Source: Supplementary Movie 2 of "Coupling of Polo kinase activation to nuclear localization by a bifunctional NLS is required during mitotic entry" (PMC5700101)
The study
Polo is a kinase that controls many steps of mitosis and cytokinesis. The authors made transgenic flies and cell lines expressing normal or mutant Polo fused at its C-terminus to GFP, and ask how the enzyme's activation relates to where it is in the cell during division.

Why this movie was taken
It shows one mutant form, Polo T182A-GFP, in a living early Drosophila embryo, where nuclei divide rapidly and together in a shared cytoplasm (a syncytium). In T182A, the threonine in the kinase's activation loop that is normally phosphorylated is replaced by alanine, so this site cannot be phosphorylated. A companion movie shows wild-type Polo-GFP. There is a single panel in greyscale; brightness is the GFP signal, the only marker. Spinning-disk confocal, one picture every 30 s; the printed clock (min:s) runs from 00:00 to 26:30. For such embryos, 19 sections of 1 µm were collected per time point; how they are displayed here is not stated. Scale bar 10 µm.

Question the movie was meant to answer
Where is this form of Polo in the embryo, and does its distribution change over time as nuclei divide?

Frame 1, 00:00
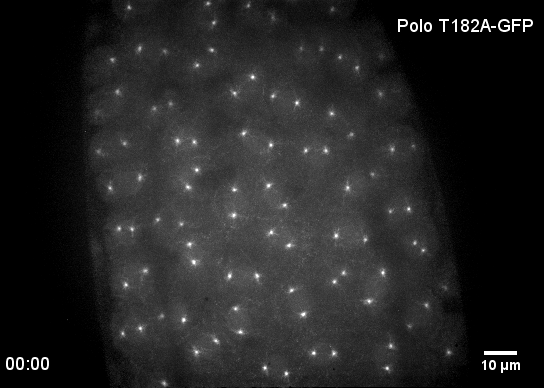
This is a syncytial Drosophila embryo, in which nuclei share one cytoplasm near the surface and divide almost together, driven by maternally supplied cyclins and kinases. Each nucleus normally carries two centrosomes, which separate around the envelope and become the spindle poles. Polo helps centrosomes recruit pericentriolar material, then acts at kinetochores and the central spindle. Its C-terminal polo-box domain docks it onto phosphorylated partners, while phosphorylation of T182 in the activation loop strongly boosts kinase activity. T182A-GFP therefore tests which destinations Polo can reach, and when, without that phosphorylation. The background does not say whether untagged Polo is also present and supporting the divisions.

At the start, the mutant protein is concentrated at centrosomes, so docking there does not require phosphorylation of its own T182. Most centrosomes are paired, commonly about 4–10 µm apart, and many carry short rays, probably pericentriolar flares or Polo along astral microtubules. Between many pairs lies a rounded, faintly brighter area, probably the nucleus, with no clear kinetochore dots or spindle. Together these signs suggest late interphase or early prophase, with centrosomes separated or still separating. The faint haze suggests at most weak nuclear enrichment, though out-of-focus cytoplasm could contribute; whether it rises as mitosis begins is the key comparison.

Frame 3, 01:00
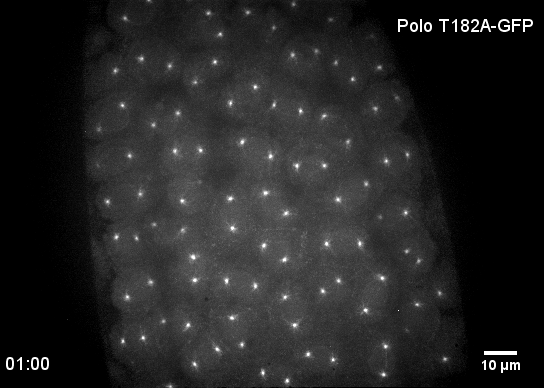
The centrosomes are still moving apart around their nuclei, so the embryo remains in late interphase or early prophase. Close pairs separate fastest: several go from about 4–6 µm to 6–8 µm within the minute, while pairs already 8–10 µm apart gain little, as expected if separation slows as they near opposite sides of the nucleus. In other studies of these embryos, cortical dynein pulling on astral microtubules and expansion of the actin caps drive this step, and probably do here.

T182A stays focused at the centrosomes and their short rays as they travel, so its docking holds during separation, though untagged Polo may be doing the catalytic work. Rounded domains of faint signal are now clearer; some are about 14–15 µm across and enclose both centrosomes. These are probably cortical cytoplasmic caps, so part of the haze I earlier assigned to nuclei may be cytoplasmic. No distinct nuclear rise, kinetochore dots or spindles are visible yet.

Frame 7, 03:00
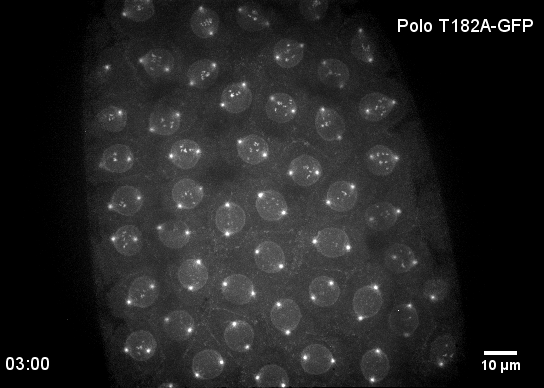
The nuclei are entering mitosis, and T182A now rises inside them. Discs about 9–10 µm across, rimmed from about 02:30 and with a centrosome at or near each side, go from about 1.35 to 1.6 times the surrounding signal between 02:00 and 03:00. The starting point is what differs from normal Polo: in the wild-type movie, nuclei are already clearly brighter than cytoplasm through interphase and brighten further at this stage. The mutant therefore lacks most of the interphase nuclear pool and arrives mainly as mitosis begins. This could be late import or, if the envelope is already becoming leaky, diffusion; an intact-looking rim does not prove a sealed envelope.

Within the nuclei, T182A then collects in bright dots, probably kinetochores, so docking there does not require phosphorylation of its own T182. The dots appear first toward the tapered end and some margins around 02:30, and by 03:00 have spread inward, while many central and lower nuclei show few or none. This fits a mitotic wave with a lag of about half a minute or more. Centrosomes lose most of their rays and become compact, probably as flares and microtubules reorganise for spindle assembly.

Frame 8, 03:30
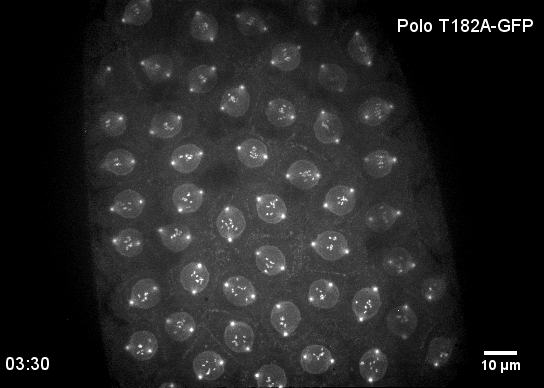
The mitotic wave has now reached the lagging central and lower nuclei, where T182A loads onto probable kinetochores within one 30-second interval. Nuclei that held only diffuse signal or faint specks at 03:00 now carry roughly 5–10 bright dots, some elongated or doubled. That count fits the eight replicated chromosomes of a diploid fly nucleus, with some sister kinetochores unresolved or overlapping. Such abrupt loading suggests that many docking sites become available together, probably as Cdk1 and other kinases phosphorylate kinetochore proteins that the polo-box domain binds.

Nuclei toward the tapered end are slightly further on: several are drawn out toward their centrosomes, and some have their dots gathered between the poles. This is probably early prometaphase, with microtubules entering near the poles and beginning to capture chromosomes, though no aligned plate has formed. The nuclear rim persists, as expected from the semi-closed mitosis of these embryos, in which the envelope opens first at the poles.

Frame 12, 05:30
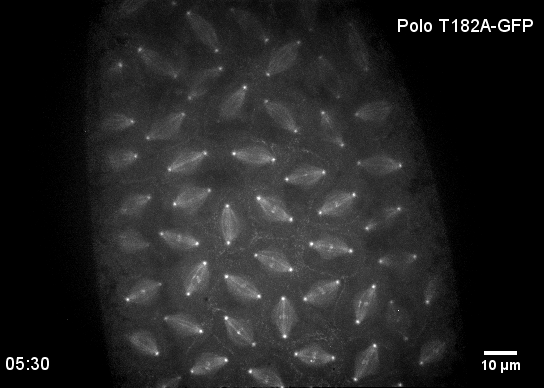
The nuclei have become bipolar spindles and reached late prometaphase or metaphase. Centrosomes that were about 9 µm apart now sit roughly 11–13 µm apart, and the round nuclei, drawn out at their poles from 04:00, have become slender spindles. The rims fade from about 04:30, probably as the envelope is remodelled around the spindle. T182A now fills the fusiform region and follows fine pole-to-pole fibres, so it reaches spindle microtubules as well as any enclosed pool.

The probable kinetochores gather between the poles by 04:00–04:30, then lose most of their T182A by 05:30, keeping about a quarter of their peak in lower nuclei. The tapered end fades first. In the wild-type movie the dots also drop to about a quarter some 2 minutes after their peak and before anaphase, so this loss is a normal step and need not mean weak retention of the mutant. It fits docking sites disappearing as microtubules attach, as reported for Polo kinases in other cells. Centrosomes keep T182A, though their foci are smaller and dimmer.

Fine beaded arcs and granules are visible between neighbouring spindles, clearest at about 03:30–04:30; they are probably pseudocleavage furrows, which in other studies deepen in metaphase and keep spindles apart (PMC4359736).

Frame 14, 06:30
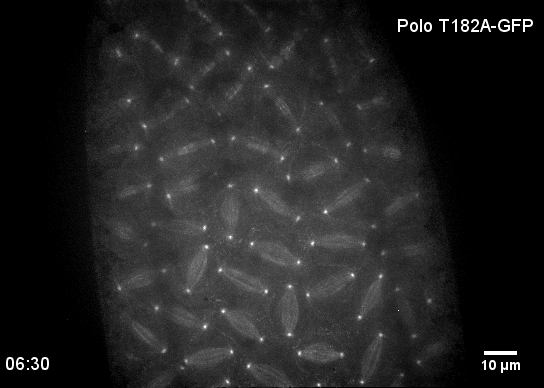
The embryo has entered anaphase, and the spindles are lengthening in a wave that leads at the tapered end. By 06:00 the probable kinetochores have lost almost all remaining T182A, while many pole-to-pole distances have risen only slightly. Over the next 30 seconds many spindles stretch to about 15–16 µm, a jump that fits anaphase B: APC/C-driven loss of cyclin B lowers Cdk1 activity, and motors slide antiparallel microtubules apart. Chromosomes are unlabelled, so their separation is inferred.

T182A still lines fibres in the lower spindles. Toward the tapered end, it is now concentrated in short fibrous bars midway between the poles, with dim gaps before the centrosomes. These bars are probably the forming central spindle, so T182 phosphorylation is not strictly required for arrival there. Falling Cdk1 may expose docking sites there, as reported for related Polo kinases. Centrosomes keep T182A, and some leading ones look elongated, perhaps as their centrioles begin to separate.

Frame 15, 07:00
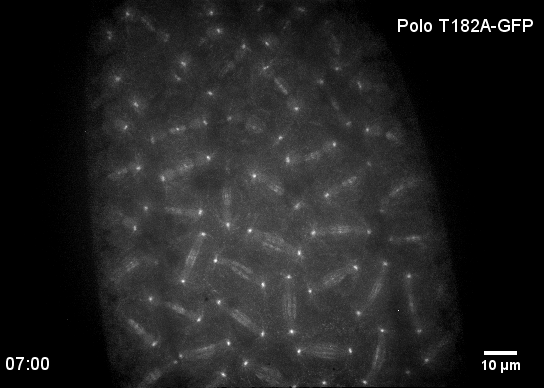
The lower spindles have joined anaphase B, so the wave that began at the tapered end now covers most of the field. Several that measured about 13–15 µm pole to pole now reach 15–17 µm and have narrowed. T182A shifts from fibres spanning the spindle to bundles near its middle, probably antiparallel microtubules of the forming central spindle. Leading spindles barely lengthen further; their T182A compacts into short midzone bars, one with a bright spot, as expected toward telophase, though no cleavage forms in these cycles.

More centrosomes look elongated or double, supporting centriole separation, and many leading ones regain soft halos or rays, probably as asters or pericentriolar material regrow. T182A therefore remains there through mitotic exit.

The spindles also shift toward the tapered end, by about 6 µm there but only about 1 µm at the lower end, while the embryo outline stays still. In other studies, anaphase elongation pushes neighbouring spindles and cortical flows carry nuclei; either could act here.

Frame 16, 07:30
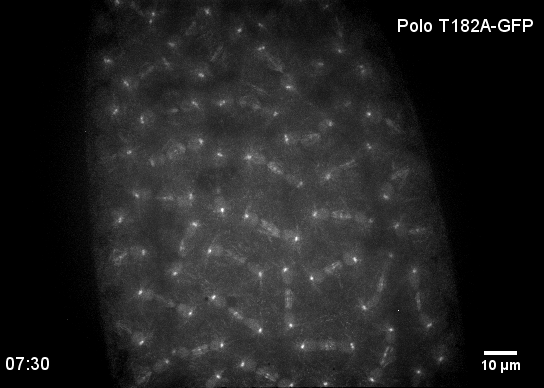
The lower spindles have now followed the leading ones into telophase, and daughter nuclei are forming. Elongation has largely stopped: many spindles remain about 15–17 µm from pole to pole, so anaphase B is essentially complete. Beside many centrosomes, T182A now marks a rounded body about 4–5 µm across, probably a daughter nucleus re-forming. The mark is weak: in the wild-type movie, the segregating poles and new nuclei are among the brightest structures at this stage. The mutant therefore seems to bind chromatin less, or to be imported or retained less, as the envelope closes; GFP alone cannot distinguish these.

Midway between the daughters, T182A is confined to a shorter central-spindle remnant, often separated from both nuclei by dim gaps. This fits the midzone compartment between new nuclei described in other studies of these embryos. T182 phosphorylation is therefore not strictly required for keeping Polo there into telophase.

Centrosomes increasingly appear as close doublets, and many carry longer rays, supporting centriole separation and aster regrowth. The shift toward the tapered end continues, still least at the lower end.

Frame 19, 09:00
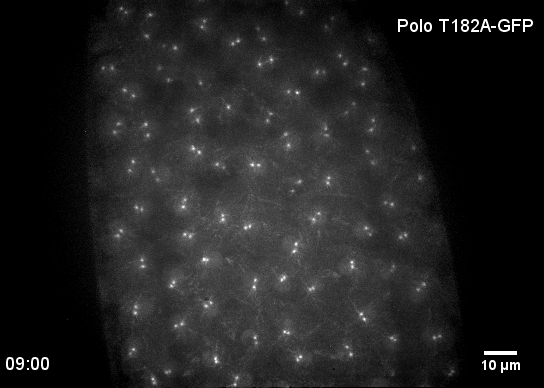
The embryo is leaving telophase and entering the next interphase. By 08:00 many T182A-lined central spindles have loosened into splayed bundles; these fade first toward the tapered end, leaving only sparse fibres by 09:00. The midzone microtubules are therefore probably disassembling, although T182A release alone would look similar. Without cytokinesis, daughters stay in one cytoplasm.

Almost every daughter nucleus now has two resolved centrosomes, both still on its former pole side. They lie about 2–4 µm apart toward the tapered end but mostly 1–2 µm apart below, so the wave carries over. Each probably holds one disengaged centriole pair member, and both keep T182A, haloes and rays. Where visible, nuclei have swollen to about 5–6 µm and their T182A stays faint. This is not simply how Polo behaves at mitotic exit: in the wild-type movie, nuclei at this stage are about twice as bright as the cytoplasm around them. The mutant therefore fails to build the usual nuclear pool as nuclei re-form.

The earlier drift has reversed: from about 08:00 nuclei move roughly 2–4 µm away from the tapered end, probably through cytoplasmic or cortical recoil. Other studies of these embryos also report collective back-and-forth nuclear motion along the long axis (PMC3813724).

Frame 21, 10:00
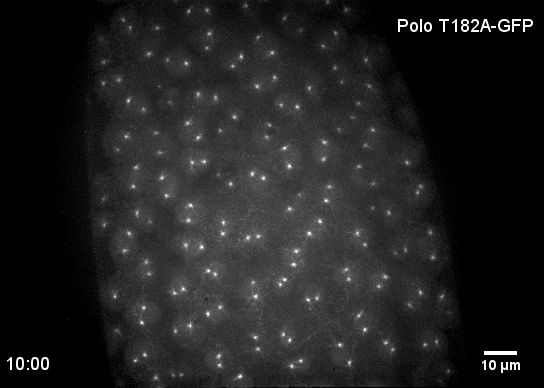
The embryo is in early interphase of the next cycle, and each daughter nucleus is already moving its two centrosomes apart. Toward the tapered end, pairs that were about 2–4 µm apart now reach roughly 4–6 µm; lower pairs go from 1–2 µm to about 2.5–5 µm, so the delay carried over from mitosis persists. Motors and astral microtubules probably drive this, as suggested for the first cycle, only minutes after centrioles disengaged. T182A stays in compact foci with short rays throughout, so it remains docked between mitoses.

The old central spindles are nearly gone, leaving a few beaded fibres in the lower field, as expected if midzone microtubules are disassembling. Beside or between many pairs, faint rounded areas have grown from about 5–6 to 7–8 µm. These are probably swelling nuclei with weak T182A, though cytoplasmic caps may contribute; no kinetochore dots are visible.

Nuclei continue drifting away from the tapered end, by about 3–4 µm in the upper field but only about 1 µm at the lower end, supporting the recoil reading.

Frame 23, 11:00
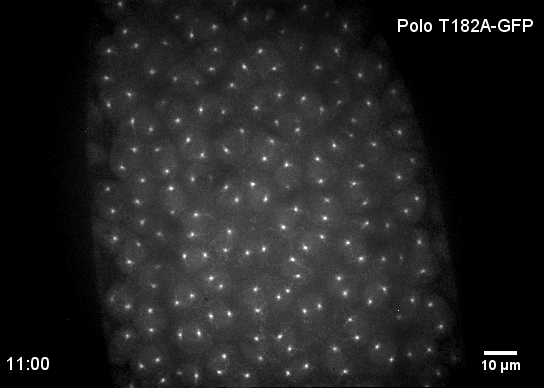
The embryo remains in interphase of the new cycle, with its centrosomes still separating around growing nuclei. Lower pairs that were about 2.5–5 µm apart now reach roughly 4.5–6 µm, while many upper and central pairs go from about 4.5–6 to 6–7 µm. The lag persists but narrows, as expected if separation slows as centrosomes near opposite sides. The arrangement resembles the opening of the movie, 11 minutes earlier, so the embryo is again in late interphase. Centrosome spacing alone is a poor clock for the whole cycle, because it flattens out before mitosis.

T182A stays docked throughout. Several centrosomes now bear one-sided, comet-like rays, probably interphase flares or cytoplasmic microtubule bundles. Only scattered beads remain of the old central spindles. Faint discs about 7–9 µm across lie between many pairs, consistent with nuclei expanding by import; no kinetochore dots have appeared, so the strong nuclear rise again awaits mitotic entry.

Nuclei still drift away from the tapered end, about 5 µm in upper and central regions but 1–2 µm at the lower end.

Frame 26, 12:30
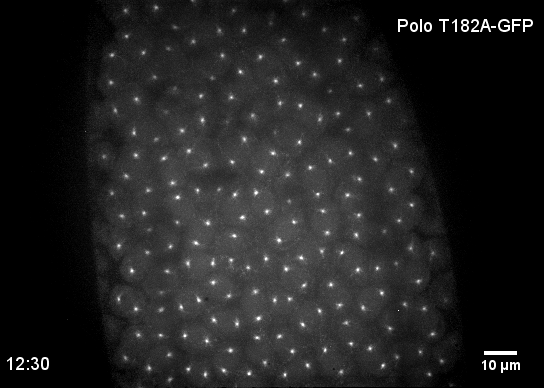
The embryo is still in interphase, with most nuclei nearing the end of centrosome separation. Lower and central pairs that were about 5–6.5 µm apart now reach roughly 6.5–8 µm, while pairs that had already reached about 7 µm gained little. A few pairs remain near 4–5 µm, though some of these could be centrosomes of neighbouring nuclei. Separation is therefore approaching a plateau while the nuclei wait for mitotic entry.

The faint discs between many pairs have grown from about 7 to 8–10 µm, consistent with nuclei still swelling by import, although surrounding cytoplasm may contribute. Their T182A remains weak, without clear rims or kinetochore dots, and its contrast with the cytoplasm even falls slightly as they swell. Nuclear growth alone therefore does not bring the strong rise seen at mitotic entry. Centrosomes keep T182A foci and short, often one-sided rays.

Drift away from the tapered end is dying out: central nuclei move about 2–3 µm, progressively slower, and the lower end shows little net shift, as expected for a recoil settling.

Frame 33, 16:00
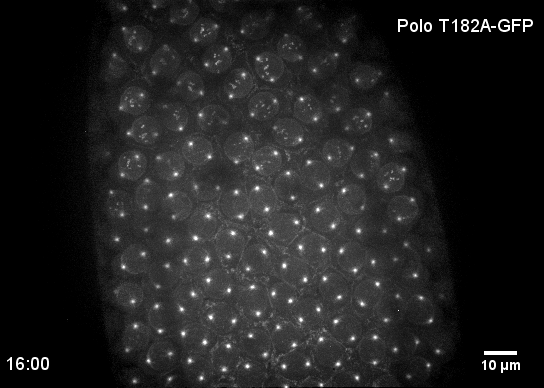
The embryo is entering its second mitosis in the movie, again in a wave from the tapered end. There, T182A rises inside rimmed nuclear discs from about 15:00. Dots, probably kinetochores, appear in a few nuclei by 15:30 and fill many in the upper field by 16:00, while central and lower nuclei still lack them. This order, nuclear rise then docking, repeats the first cycle and probably reflects spreading Cdk1 activation. First dots to first dots takes about 13 minutes. Comparable centrosome spacing came about 2.5 minutes before the first dots at the opening, but 4.5 minutes before them this time, so late interphase probably lengthened; divisions are known to slow over nuclear cycles 11–13 (PMC10898259).

Most centrosome pairs are now about 7–9 µm apart. Their T182A has built up by at least half since 09:00, and the foci lose most of their rays and look compact, as before the last spindle assembly. Centrosomal Polo-GFP also accumulates during interphase in published embryos (PMC9156973).

From about 14:00, beaded lines and granules gather between neighbouring nuclei, outlining more complete polygons than the sparse arcs of the first mitosis. These are probably pseudocleavage furrows, which separate neighbouring spindles. T182A may associate with their membranes or nearby vesicles, although membrane autofluorescence is possible.

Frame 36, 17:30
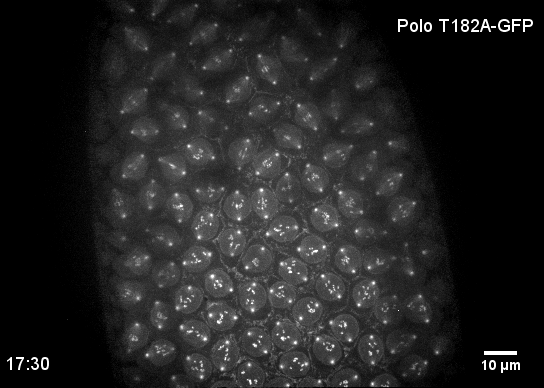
The mitotic wave now sweeps the rest of the field. Lower nuclei first brighten as rimmed discs at 16:30, then load T182A onto probable kinetochores by 17:00, and the dots brighten further by 17:30. Nuclear rise before docking thus repeats in lagging nuclei, arguing that nuclear entry alone does not create docking sites. Several lower nuclei on the flanks have dots at 16:30 while central neighbours lack them, as some margins did in the first mitosis, so the wave does not run solely from the tapered end. First dots reach nearly all nuclei in about 1.5 minutes, against about 1 minute last time; mitotic waves are known to slow with successive cycles (PMC3813724), but 30-second sampling makes this only suggestive.

Toward the tapered end, nuclei become fusiform spindles, about 9–11 µm between poles. Many gather their dots centrally, and T182A there dims while appearing along fibres, probably as kinetochores attach. Lower nuclei remain rounded and rimmed, probably in early prometaphase. Furrow-like lines persist between neighbours.

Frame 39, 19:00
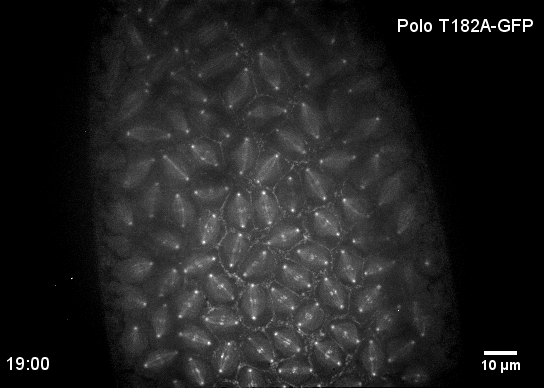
The nuclei have now become bipolar spindles, and most are in late prometaphase or metaphase. Lower centrosomes move from about 8 to 10 µm apart, while spindles nearer the tapered end reach about 11–13 µm, so the lag persists. Lower nuclei are still round and rimmed at 18:00, become lemon-shaped by 18:30 and lose most of their rim by 19:00, yet a fusiform haze of T182A remains, suggesting that the spindle region keeps a partly enclosed pool.

Probable kinetochores first gather between the poles, then lose T182A. Leading spindles are nearly clear by 19:00, whereas many lower ones keep dim central spots, some in pairs or short rows along the spindle axis, perhaps sisters under tension. As the dots fade, T182A fibres stand out, repeating the first mitosis and supporting attachment-linked loss. No midzone bars or clear anaphase elongation are visible.

Furrow-like lines become more continuous around individual spindles, supporting the pseudocleavage reading; in other studies, these barriers are deepest around metaphase and keep neighbouring spindles apart.

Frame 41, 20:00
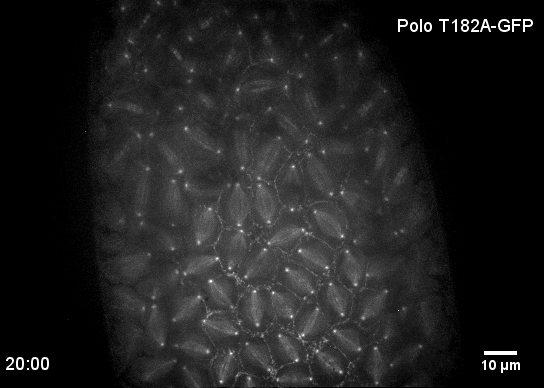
Anaphase is spreading from the tapered end. Leading spindles lengthen from about 11–12 to 14–15 µm between poles, and T182A leaves their full-length fibres for short central bars. This repeats the first mitosis and fits falling Cdk1 activity, anaphase B sliding and central-spindle assembly. Spindles midway along the field are only beginning, going from about 10 to 11–12 µm with fibres still spanning them, whereas lower ones stay near 10–11 µm, probably still in metaphase or just at anaphase onset.

In those lower spindles, the probable kinetochores still hold dim T182A at 19:30 but are almost clear by 20:00. The loss therefore precedes obvious elongation, as expected if attachment, rather than pole separation, removes docking sites. Centrosomes keep T182A, and furrow-like lines persist around many lower spindles.

Spindles shift about 7 µm toward the tapered end there, while lower ones move about 2 µm the opposite way, so the layer stretches. Leading-spindle elongation or cortical and cytoplasmic flow could drive this.

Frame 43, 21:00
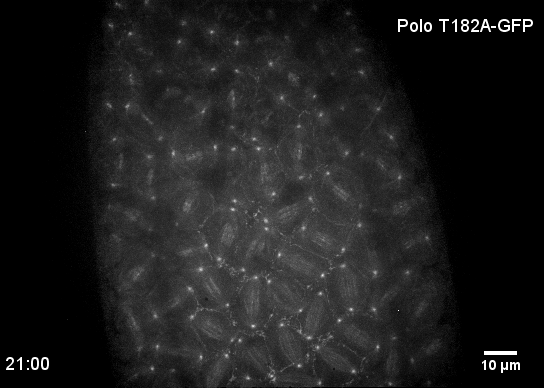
Anaphase B has now spread to the lower spindles. Several go from about 10–11 µm between poles at 20:00 to 12 µm at 20:30, then 14–15 µm at 21:00, so elongation starts slowly and then accelerates, as expected once antiparallel microtubules begin to slide.

The lower spindles also change from pointed fusiform to barrel-like. T182A's diffuse haze fades, and its fibres now run nearly parallel across the middle, leaving dim gaps before the centrosomes. These gaps probably hold the separating, unlabelled chromosomes. Farther toward the tapered end, T182A is already packed into short midzone bars, so the shift from spindle to central spindle again follows the wave, without T182 phosphorylation. Centrosomes keep T182A.

Furrow-like lines still run around many lower spindles, though fainter and with gaps beginning to open, so the barriers probably start to regress during anaphase.

Mid-field spindles shift about 6–10 µm toward the tapered end, but the lower ones only 1–2 µm, reversing their earlier drift. Elongating spindles may push their neighbours, although flow remains possible.

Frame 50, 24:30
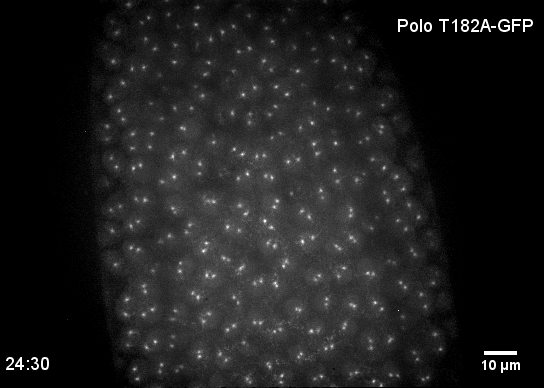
The embryo completes its second mitosis and enters another early interphase. By 21:30–22:00 T182A in the lower spindles shortens from long fibres to compact midzone bars. By 23:00 few remain, and most centrosomes are close doublets. The central spindles have probably disassembled, although they may lie below the sharpest plane.

Nuclei share one cytoplasm again at higher density, each with two separating centrosomes. Pairs that were mostly 1–2 µm apart at 23:00–23:30 now reach about 4 µm toward the tapered end but only 1.5–2.5 µm lower down, so the wave carries over again. T182A foci look brighter and sit within faint rounded haloes about 6–8 µm across, probably cytoplasmic caps or re-forming nuclei; no kinetochore dots are visible. Centrosome docking without T182 phosphorylation therefore survives a second mitotic exit.

Furrow-like lines outlast anaphase: thin lines still run between lower nuclei at 23:00–23:30 and break into sparse granules by 24:30.

The shift toward the tapered end finishes by about 22:00, then reverses as in the first cycle. By 24:30 the upper layer has moved roughly 10 µm or more away from the tapered end, while the lower end has hardly moved.

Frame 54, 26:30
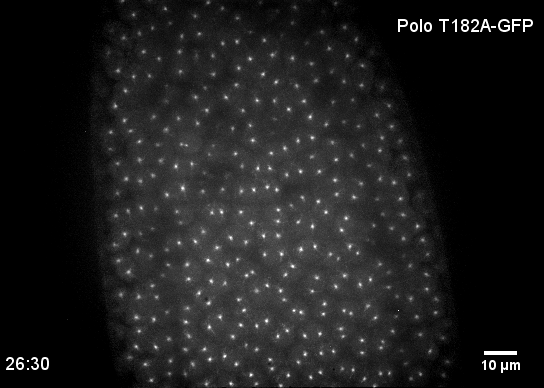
The embryo is in its third interphase of the movie, and each nucleus is again moving its centrosomes apart. Many lower pairs go from about 1.5–2.5 to 4–5 µm, while pairs already near 4 µm gain only about 1 µm, so the lag largely closes; a few stay at 2–3 µm. With more nuclei packed together, the centrosomes now form a fairly even array in which partners are harder to assign. This stage resembles 10:00, about 16 minutes earlier, against 13 minutes between the two mitotic entries, consistent with a lengthening cycle.

T182A remains in compact centrosomal foci with short rays, and nuclei show no strong rise or kinetochore dots. In the wild-type movie, by contrast, nuclei stay visibly brighter than cytoplasm throughout interphase. Furrow-like granules have mostly gone by 25:30, as expected if the barriers retract between mitoses. Nuclei again drift about 3–4 µm away from the tapered end, but little lower down, as the recoil settles.

Across two mitoses T182A followed the same changing itinerary, so reaching these sites does not strictly require T182 phosphorylation. Its clearest departure from the wild-type movie is the lack of strong nuclear accumulation at mitotic exit and through interphase.

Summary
In this syncytial embryo, nuclei divide in mitotic waves, led mainly by the tapered end but with some flank nuclei early. T182A-GFP changes location as the waves pass. At 00:00–01:00, separating centrosomes hold it while nuclei stay faint. From 02:00 it rises within rimmed nuclei, then loads onto probable kinetochores (02:30–03:30), probably as mitotic kinases create docking sites. Spindle fibres carry it by 05:30, while kinetochores lose it, probably as microtubules attach. During anaphase B (06:00–07:00) it concentrates at central spindles, which disappear by about 10:00 without cytokinesis.

Each daughter nucleus inherits a centrosome that becomes a separating pair, and centrosomal T182A builds up again through interphase. A second mitosis repeats the sequence: nuclear rise from 15:00, kinetochores from 15:30, spindles by 19:00, and central spindles from 20:00 into about 22:00. Furrow-like lines, sparse in the first mitosis, now outline most spindles. By 26:30, a denser third interphase shows T182A mainly at centrosomes. First kinetochore dots recur after about 13 minutes.

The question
The movie answers clearly where T182A goes and that its distribution changes with the cycle. It marks centrosomes throughout (00:00, 10:00, 26:30), probable kinetochores in early mitosis (03:00–03:30, 16:00–17:30), spindle fibres (05:30, 19:00) and central spindles (06:30–07:30, 20:00–22:00). Interphase nuclei remain faint, and nuclear signal rises only shortly before kinetochore docking.

The wild-type movie shows what the mutation changes. Wild-type Polo reaches the same mitotic sites, and its kinetochore signal also falls before anaphase. But its nuclei are about twice as bright as the surrounding cytoplasm after telophase and still about 1.5 times just before mitosis, whereas T182A nuclei reach at most about 1.1–1.4 times in interphase. Wild-type Polo also forms a narrower bar across the central spindle than the T182A bundles. T182 phosphorylation is thus not strictly required for mitotic docking, but the mutant lacks the normal strong nuclear pool. Each form is one embryo with unknown display settings, so amounts are approximate, and untagged Polo may also be supporting division.

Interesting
1. T182A rises in nuclei roughly 30–60 seconds before kinetochore docking, in both mitoses. Wild-type Polo also rises then, but from an already bright nucleus. In the authors' NLS7A-GFP movie, nuclei stay darker than cytoplasm until they brighten abruptly at mitotic entry, so envelope opening can probably admit Polo without normal import. T182A nuclei never look clearly dark, so the mutant may be imported or retained poorly rather than excluded. I am confident of the order and the contrast, not the mechanism. Photobleaching interphase nuclei, beside a reporter that leaks at envelope opening, would test it.

2. Beaded lines lie between nuclei in both mitoses (faint at about 02:00–06:00, stronger from 14:00, most complete at 17:30–20:00, mostly gone by 25:30). Granules and arcs also lie between nuclei in the wild-type movie, so they are not specific to the mutant. Polo may associate with pseudocleavage membranes or vesicles. I am fairly confident the lines are furrows, but unsure the signal is Polo rather than autofluorescence. Membrane or myosin markers, with GFP-free embryos as controls, would help.

3. Nuclei move toward the tapered end during anaphase and back in interphase, in both cycles, while the outline moves little. Such collective motion along the long axis after mitotic waves is known in these embryos (PMC3813724). Spindle pushing or cortical flow followed by recoil could explain it. I am confident of the motion, less of its cause. Tracking yolk and cortical myosin, or blocking spindle elongation or contractility, would separate these.

